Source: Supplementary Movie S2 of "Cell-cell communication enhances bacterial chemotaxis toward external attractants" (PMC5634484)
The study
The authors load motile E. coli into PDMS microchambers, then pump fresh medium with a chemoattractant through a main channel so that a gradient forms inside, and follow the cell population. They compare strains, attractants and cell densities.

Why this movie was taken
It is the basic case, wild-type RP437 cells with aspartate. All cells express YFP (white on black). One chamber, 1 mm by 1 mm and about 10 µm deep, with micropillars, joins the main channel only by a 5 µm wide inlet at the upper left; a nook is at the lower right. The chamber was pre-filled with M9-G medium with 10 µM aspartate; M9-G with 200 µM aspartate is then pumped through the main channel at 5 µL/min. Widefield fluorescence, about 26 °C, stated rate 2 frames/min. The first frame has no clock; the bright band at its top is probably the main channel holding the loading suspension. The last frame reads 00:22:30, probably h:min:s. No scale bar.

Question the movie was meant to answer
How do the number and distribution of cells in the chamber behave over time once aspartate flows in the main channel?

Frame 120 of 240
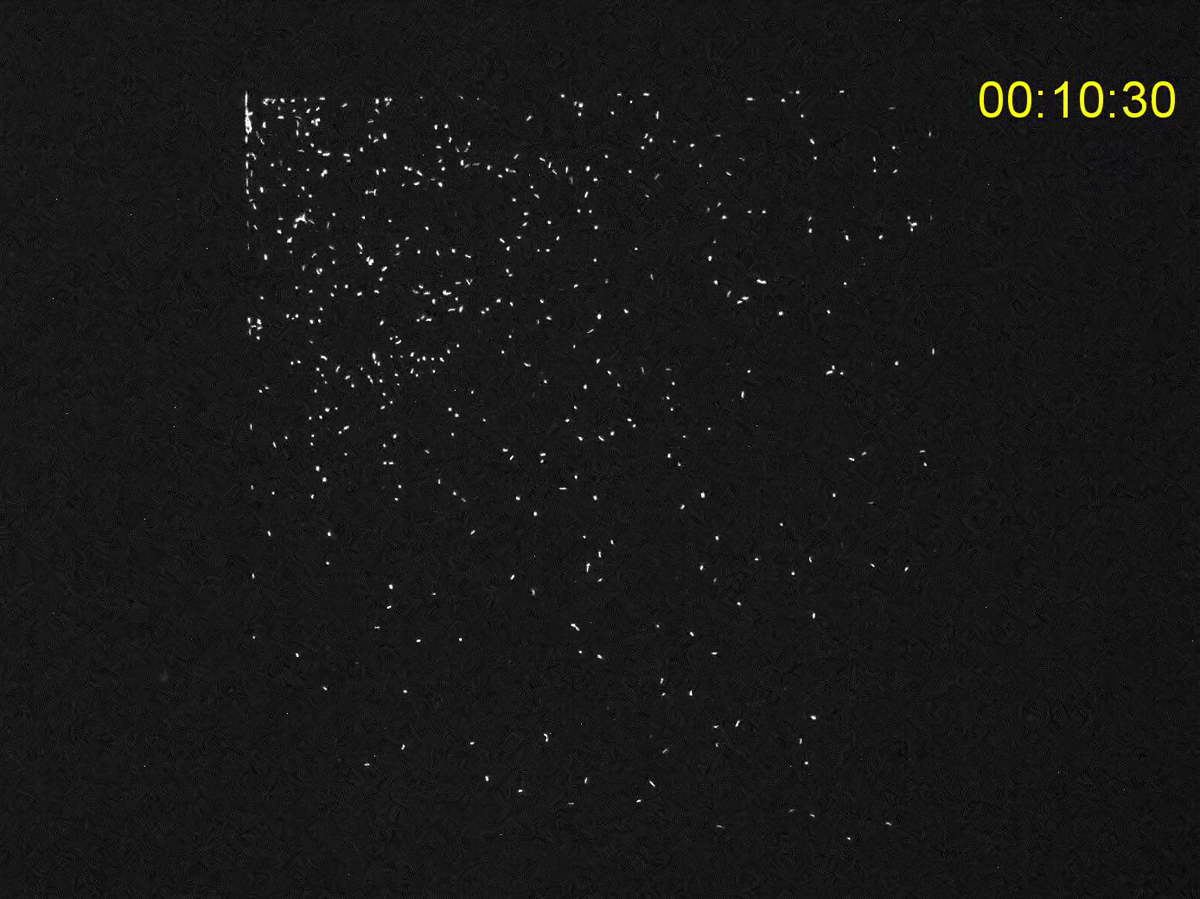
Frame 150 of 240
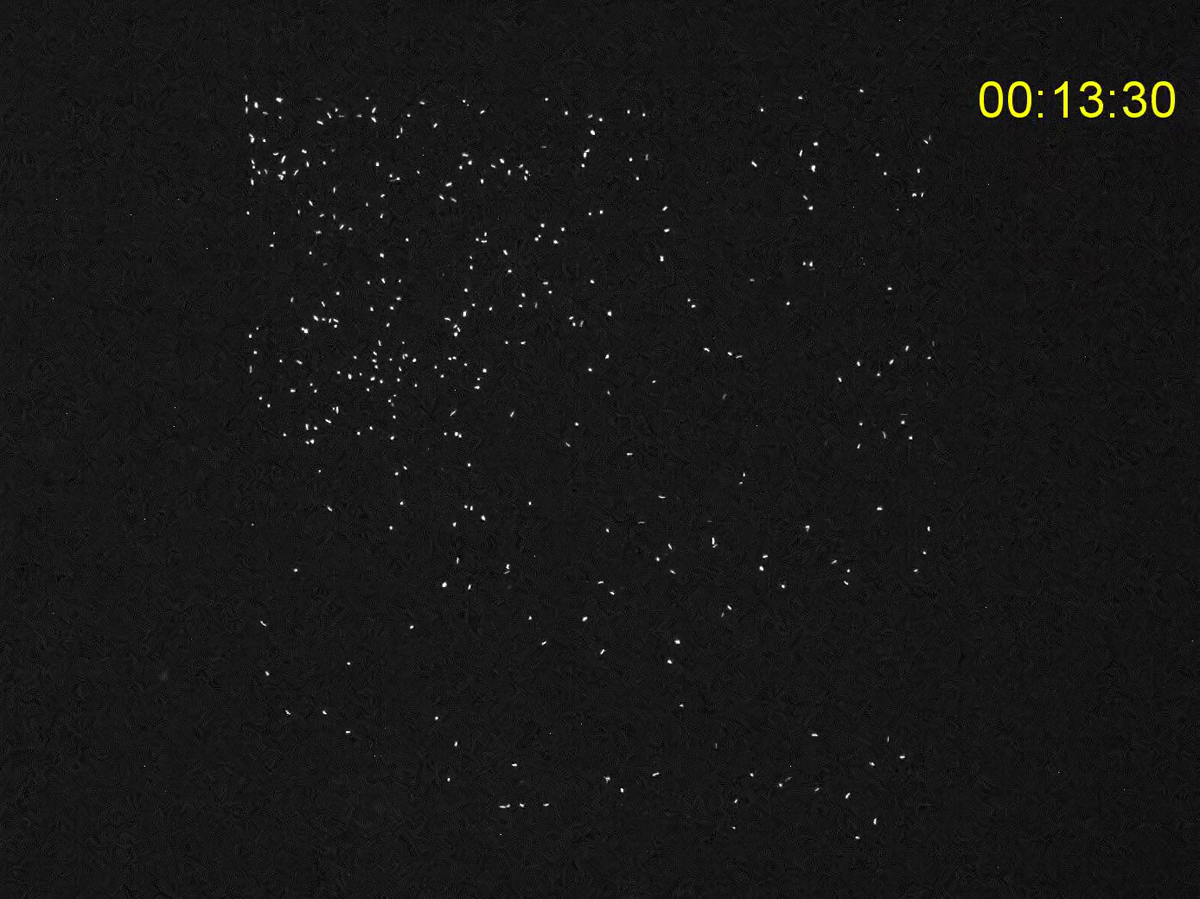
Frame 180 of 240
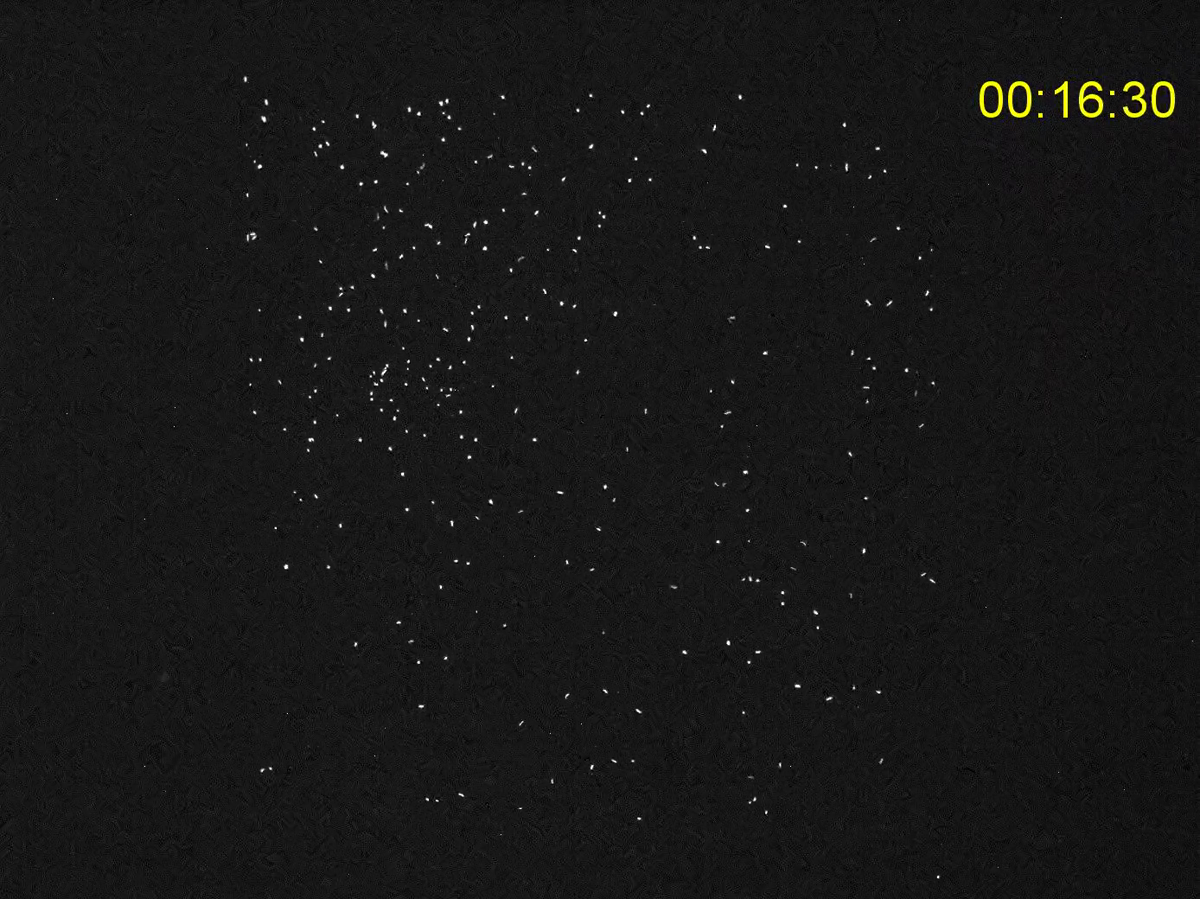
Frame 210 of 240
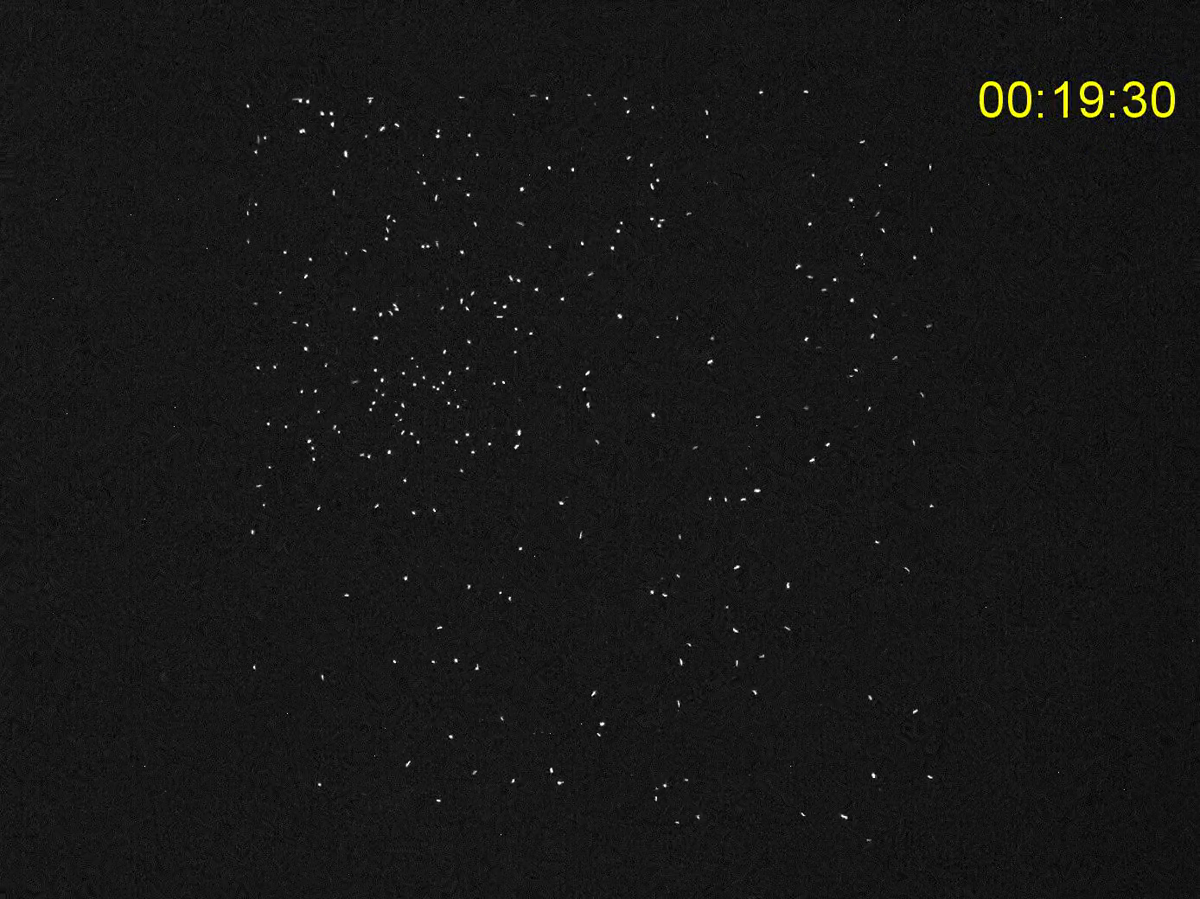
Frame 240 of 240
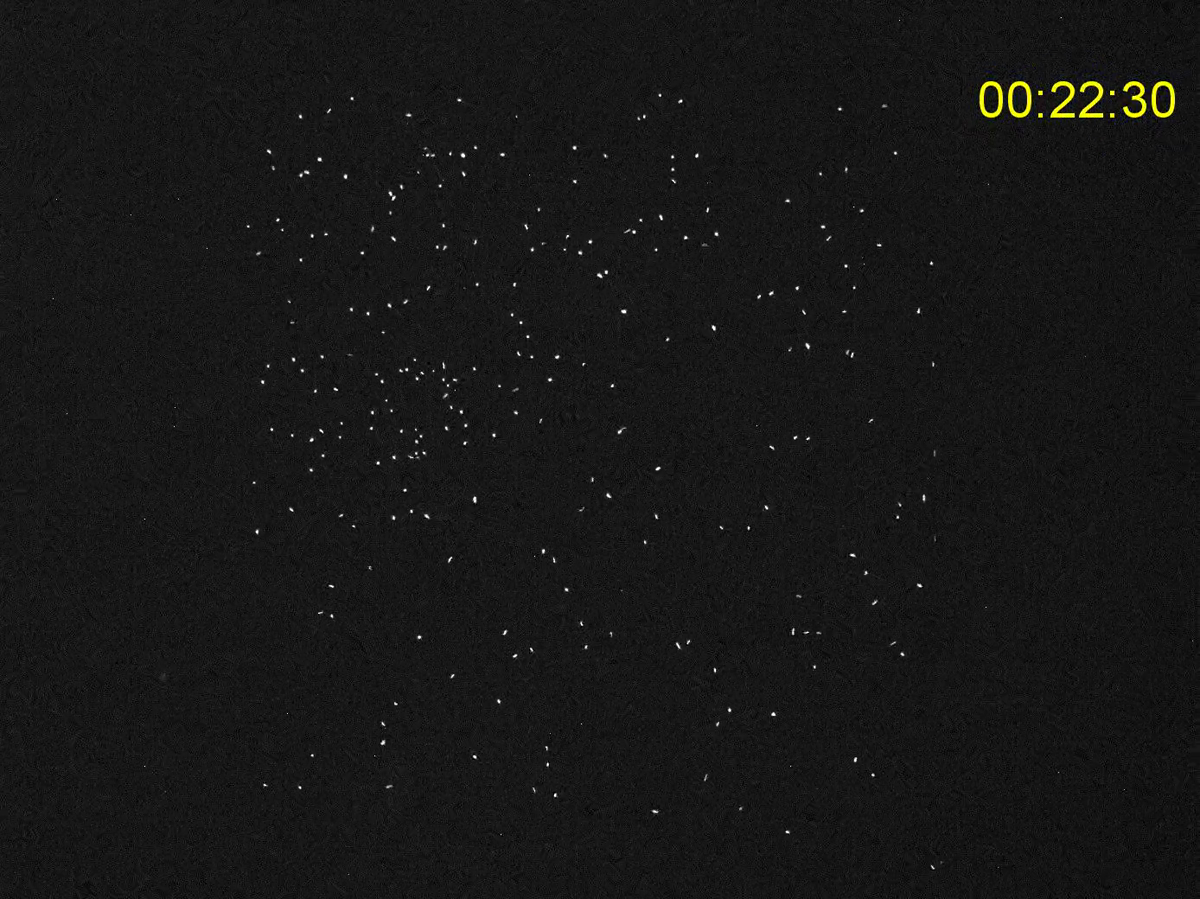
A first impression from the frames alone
The aspartate gradient probably had not flattened when the crowd disappeared. The notes repeatedly explain the late loss of bias by aspartate becoming even. A rough diffusion estimate disagrees. The stated geometry is 1 mm x 1 mm x 10 µm with a 5 µm opening. The passage looks a few tens of µm long (estimated from the gap between channel and chamber), and a small amino acid diffuses at roughly 800-900 µm²/s. Passage plus corner spreading then gives a filling time of the order of two hours or more, against 22 min filmed. Without convection, a source gradient should still exist at the end. If so, the weak late bias needs another cause: the responders have gone, the residue is insensitive, receptors are adapted or saturated, or the effective gradient was not only aspartate.

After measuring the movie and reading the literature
Food gradient probably outlasts the departing bacterial crowd
When most bacteria had left the chamber the aspartate gradient had very probably weakened but not flattened: the paper's own dye measurements, made in other runs of the same device, show a clear slope at 20 and 40 minutes.

Wild-type E. coli leave the chamber through one 5 µm passage soon after aspartate enters the main channel. The first reader argued that aspartate could not have evened out by the end, so the weak late bias needs another cause. No tracer was filmed in this movie, so the gradient in this chamber is inferred, not seen.

The cells first. Counts fall from 2233 to 474 by 10.5 min and 269 at 22.5 min. The late picture mixes two populations. About 80 cells barely move and mostly form an arc 300-600 µm from the inlet, which distorts simple measures of crowding. Among fast cells, corrected for the filter, density within 500 µm of the inlet is 3.1 times that of an even spread at 8.5-10.5 min and 1.36 times at the end. This correction lacks a pre-flow null, and missed slow cells could inflate it. Two results go the other way: total loss at the end (0.016/min) is close to that of delta-tsr cells, and those cells show no inlet crowding although they should face the same gradient. So crowding cannot measure the gradient.

The argument next. A diffusion model of the stated geometry fills the chamber only to 8-12% by 22.5 min and 35-49% by two hours for aspartate-like diffusion. The first reader's estimate is sound for pure diffusion. But the paper's tracer reached centre and nook about four times faster than modelled, and the authors attribute the excess partly to weak flow from PDMS deformation. In S2, 70 slow-cell tracks fan outward at about 0.05 µm/s to the end; 17 farther ones do not, so lasting inflow is possible but not established.

The conclusion nevertheless holds. The test the first reader proposed is already published: dye at 20 min falls from about 105 at the inlet to 27 at the nook and is still sloped at 40 min (one time course; three devices agree at 10 min), and the text reports a gradient for over two hours. The stated refuter, a flat profile within 15-20 min, fails.

Why does the bias weaken? Converting dye to aspartate, I estimate that receptor drive falls by about 30% between 2 and 20 min, and by more than half in the first 400 µm [inference]. Strong responders may have left, given known variation among clonal cells; non-swimmers remain; any density-dependent signal, the authors' proposal, would fade. This movie cannot divide the credit.

Verdict: persistence is supported, the pure-diffusion reasoning is wrong in detail, and the point is stated and plotted in the source paper. Low interest.

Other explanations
1. Aspartate was even by 15-20 min. Against: dye sloped at 20 and 40 min; fast cells still biased. For: end-of-movie loss rate near that of nonchemotactic cells. About 5%.
2. Gradient persists with pure slow diffusion, as the first reader assumed. Against: at D 340 the model gives centre 0.036 and nook 0.016 of the channel at 20 min; dye gives 0.146 and 0.070, about four times more; the paper says exchange is not only diffusion and is slower without flow. Rejected (under 5%); its conclusion survives.
3. Residue is only non-swimmers. Partly true: about 80 of about 285 per frame are slow, about 125 pass the strict fast filter, about 80 are unclassified.
4. Residual swimmers less sensitive. Compatible, about 50%; full insensitivity is opposed by enrichment 1.36-3.09, subject to its cautions. Needs naive cells; cannot be run.
5. Receptors saturated. About 10%: estimated aspartate at 20 min is about 98 µM inlet and 23 µM nook, below the 3 mM upper constant (inference).
6. Early effective gradient was also a secreted Tsr attractant (the authors' claim); density effect and delta-tsr delay agree. About 55% as a contributor; S2 cannot test it.

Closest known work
Nearest: PMC5634484, the source, opened. Same device, same claim, with the dye experiment the first reader asked for; it adds flow to diffusion. Left as new: only the late slow-cell arc with outward creep and the declining bias of residual fast cells, from one movie.
PMC6478840 (Salek 2019), passages opened: clonal E. coli differ in chemotactic sensitivity and can be sorted in MeAsp gradients; supports 'good responders leave first'; different device.
PMC2851563 (Jiang 2010), passages opened: modelled drift follows the relative gradient; not this geometry.
Searches in checks gave nothing closer; other hits not opened.

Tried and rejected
Centroid and all-cell density as bias: confounded by the slow-cell arc. Uncorrected fast-cell enrichment: too low, because the filter discards fast cells near others; corrected in a check, without a pre-flow null. Stage drift for the creep: rejected by 2 of 2 fixed specks. Wrong clock (30 s/frame): Fig. 2 agrees with 6 s/frame. Creep in S3 and S4: tracker unsuitable. Inflow as full cause of the fast dye filling: 40 µm²/s is too small; 100 fits centre and nook (0.145, 0.067) but overshoots the inlet (0.79 against 0.46), so the model is only indicative.

